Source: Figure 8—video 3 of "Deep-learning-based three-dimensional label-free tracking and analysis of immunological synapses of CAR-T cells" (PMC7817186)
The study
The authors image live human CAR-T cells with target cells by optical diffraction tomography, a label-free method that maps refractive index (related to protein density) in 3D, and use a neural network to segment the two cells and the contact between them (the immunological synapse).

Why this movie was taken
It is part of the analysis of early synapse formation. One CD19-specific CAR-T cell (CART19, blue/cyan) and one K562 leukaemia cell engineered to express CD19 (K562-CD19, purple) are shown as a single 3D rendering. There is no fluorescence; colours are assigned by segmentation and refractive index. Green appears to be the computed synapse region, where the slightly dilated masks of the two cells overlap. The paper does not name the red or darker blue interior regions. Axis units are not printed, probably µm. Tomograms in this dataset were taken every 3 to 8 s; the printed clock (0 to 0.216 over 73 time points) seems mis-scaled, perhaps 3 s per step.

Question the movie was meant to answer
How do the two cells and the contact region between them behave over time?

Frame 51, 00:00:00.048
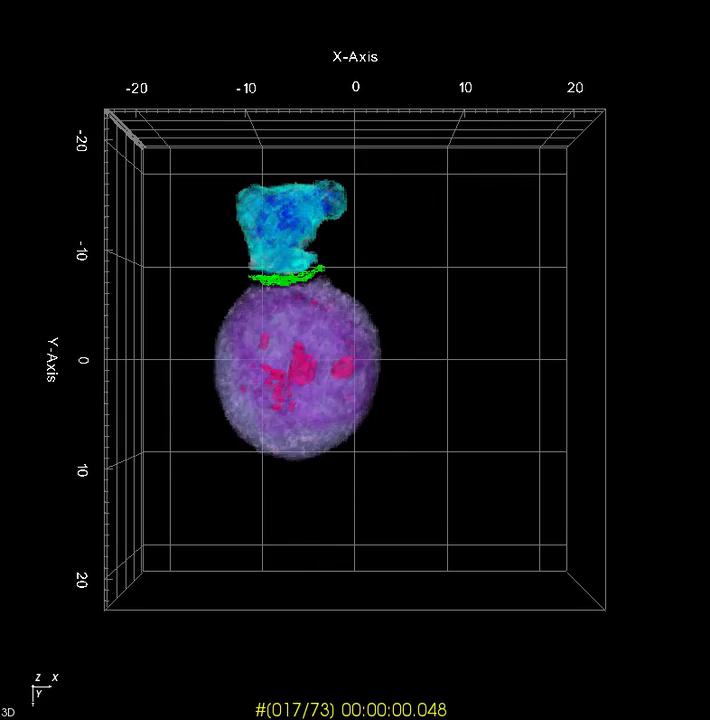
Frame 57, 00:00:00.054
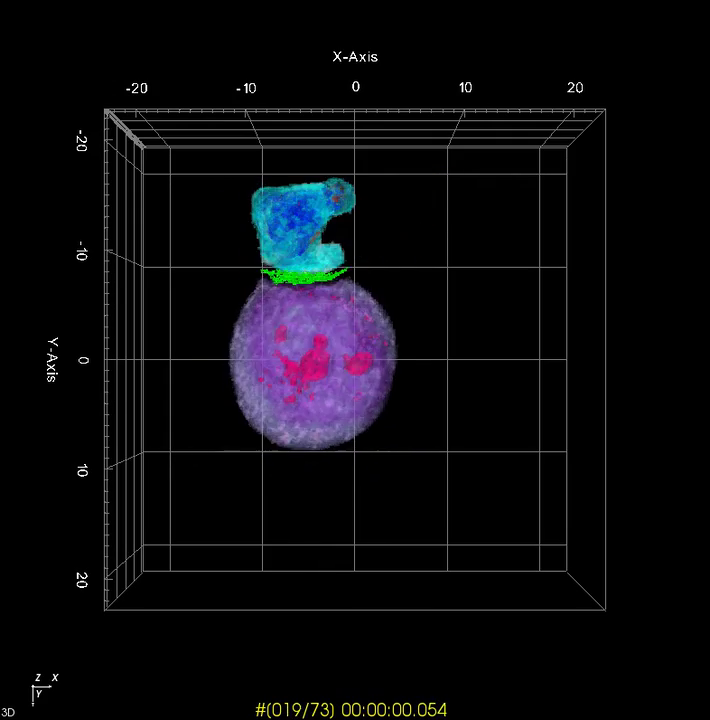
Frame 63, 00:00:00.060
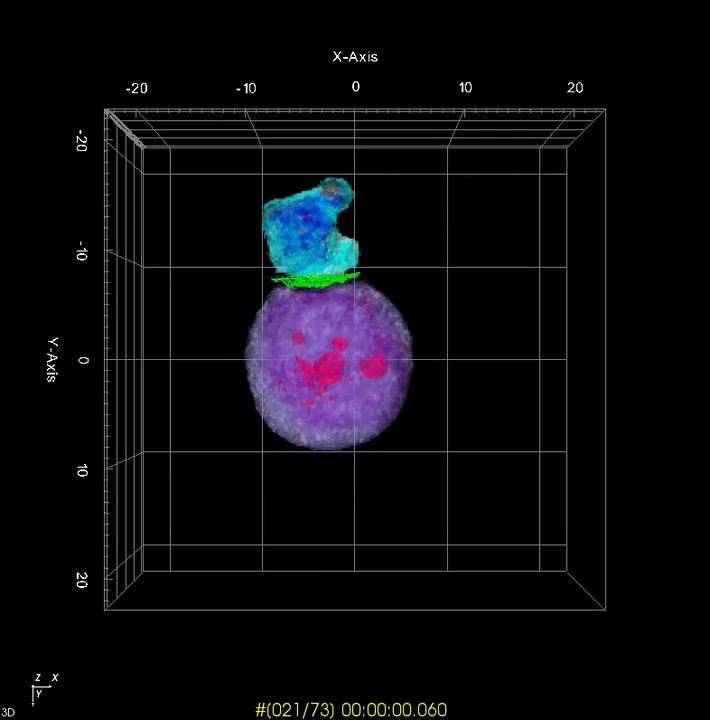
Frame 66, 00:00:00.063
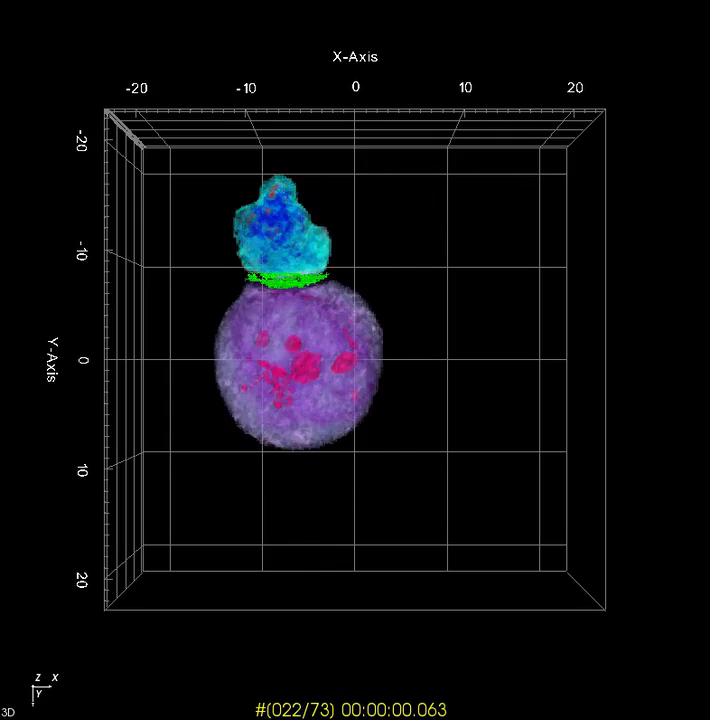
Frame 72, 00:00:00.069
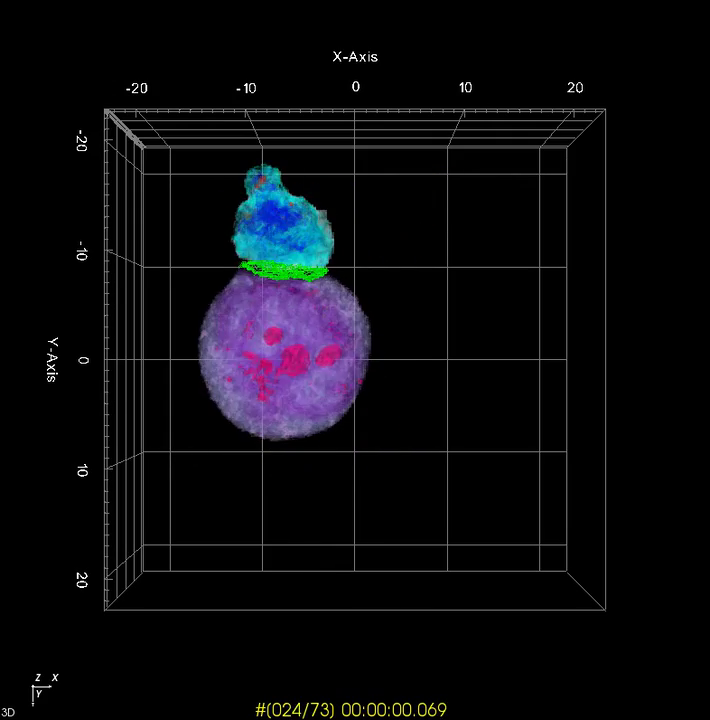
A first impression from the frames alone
Protrusion may keep returning to the same sector of the contact. The frames show a lip and blunt lobe growing on one flank at frames 48-63. A bulge persists on that side at frames 69-94, the second spreading burst starts there at about frames 96-102, and a pale sheet appears there at frames 125-154. The notes locate these events relative to the knob, which itself swung across the cell around frame 66, so they read as different flanks. The largest K562 dense bodies keep their broad left-right order, which argues against a half turn of the pair. I infer that one part of the T-cell edge stayed protrusive for much of the movie. A local store of actin regulators, local receptor or adhesion clusters, or simply the free space on that side could explain it. A T cell that spreads from a remembered sector differs from the symmetric radial spreading often seen on coated glass.

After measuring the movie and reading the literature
CAR-T cell's side protrusions: same spot not proven
One killer T cell pushes out a lobe, a spreading edge and a thin sheet on the same side of the picture as it flattens on a leukaemia cell, but the target turns, the T cell shifts and other edges protrude too, so the movie cannot show whether it keeps using one spot.

The test that would settle this, registering T cell and target separately in 3D across frames 63-66, cannot be run from one projected rendering. What follows is one pair in one movie.

A CAR-T cell lands on a leukaemia cell and flattens on it. The first reader saw lobe, burst and sheet on one flank and proposed a lasting sector. The events exist. A lip becomes a blunt lobe on the viewer's right at 48-63, a bulge remains to frame 94, the second burst carries the right contact end from +40 to +60 px while the left barely changes, and a pale sheet appears almost wholly on the right at 124-154. But of five distinct events three are on the right; a left fringe at 108-112 and a flap facing the viewer at 151-163 are not.

How one-sided the cell is depends on the axis chosen. About the T-cell nucleus, the base is right-biased in 9 of 10 time points at 66-93, which favours the reader. It is not so at 48-63, 105-121 or 124-154, and reverses in 4 of 4 at 157-166, where nuclear masks are small. Other axes give different counts, and the centroid version misses the visible lobe at 63, so its near-zero values prove little.

Sector identity is the main gap. The unchanged order of the dense bodies rules out a half turn, but a rigid fit gives 18 deg of turn in the single step 63-66 and about 25-30 deg between the lip and most later events. That step is the largest image change in the movie, and the knob crosses the contact midline, more than the target's turn easily explains. So the T cell moved or reshaped exactly where the lobe must be followed. A broad shared sector is neither shown nor refuted.

Other pairs split. Video 2 switches flank; the CD19-28z pair keeps a lasting right lobe after a slight left bias.

The source paper measures area, density and displacement, not protrusion angle, in the text and figures examined. Rim protrusion on live targets is known, as are undulating lamellae, angular mapping in NK cells and pseudopods recurring near earlier ones.

I judge ordinary rim protrusion most likely, about 60%. Mechanism is untested: there is no actin or receptor label. Sector memory stays possible at about 10-15%.

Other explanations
1. A T-cell-fixed sector stays protrusive: about 15%. For: same projected side; a 25-30 deg target turn between lip and sheet still allows a broad sector; lasting one-sided lobe in the CD19-28z pair. Against: T cell unregistered; knob moves further than an 18 deg rigid turn easily explains; flanks switch in video 2.
2. Site belongs to the target or to free surface on the right: about 15%. For: at frame 87 the contact sits left of the target mid-line (-62, +25 px), leaving room on the right. Against: the target turns while events stay on the viewer's right; no receptor label.
3. Segmentation or display creates lobe or sheet: about 5%. For: green is only the overlap of masks dilated by two voxels (437 nm); the paper admits segmentation spikes. Against: lobe and sheet persist over many time points.
Remaining 5%: none of these. Under all of them an omitted interval at 63-66 is possible; the clock only counts time points, so this is untested.

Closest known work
Nearest: PMC4448150 (opened): CTLs meeting live targets make actin projections at the leading edge, then around the synapse periphery. Same: rim protrusion on a live target. Left as new: only the possible angular recurrence, which is not shown here.
PMC3890291 (opened): lamellipodial protrusion at T-B contacts needs Arp2/3, WAVE2, COTL1; no angular memory in passages read.
PMC7049817 (opened): symmetric T-cell synapses on coated glass, undulating lamellae, later symmetry breaking.
PMC2707003 (opened): NK spreading symmetric on anti-NKG2D, asymmetric on anti-LFA-1, mapped by angle. Closest method; different cell and substrate.
PMC7465517 (opened): review; new pseudopods start near earlier ones, called memory. Closest idea; not at a synapse.
PMC12265740 (abstract only): protrusions start CAR signalling faster.

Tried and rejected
T-cell angular registration from the knob: rejected, it may slide over the surface and its depth is unknown. Before about frame 57 the knob marker picks the topmost edge, not always the knob. Pale-pixel count for the lobe: finds the late sheet but gives 0 for the visible lobe at 48-63, so used only for the sheet. Flank asymmetry about the T-cell centroid: finds lobes in video 2 but not the frame 63 lobe here, so its nulls are not used as proof of symmetry. Automatic dense-body centroids merge bodies, so positions were read by eye. Fig 9 flank magnitudes where the target mask fails were not used.

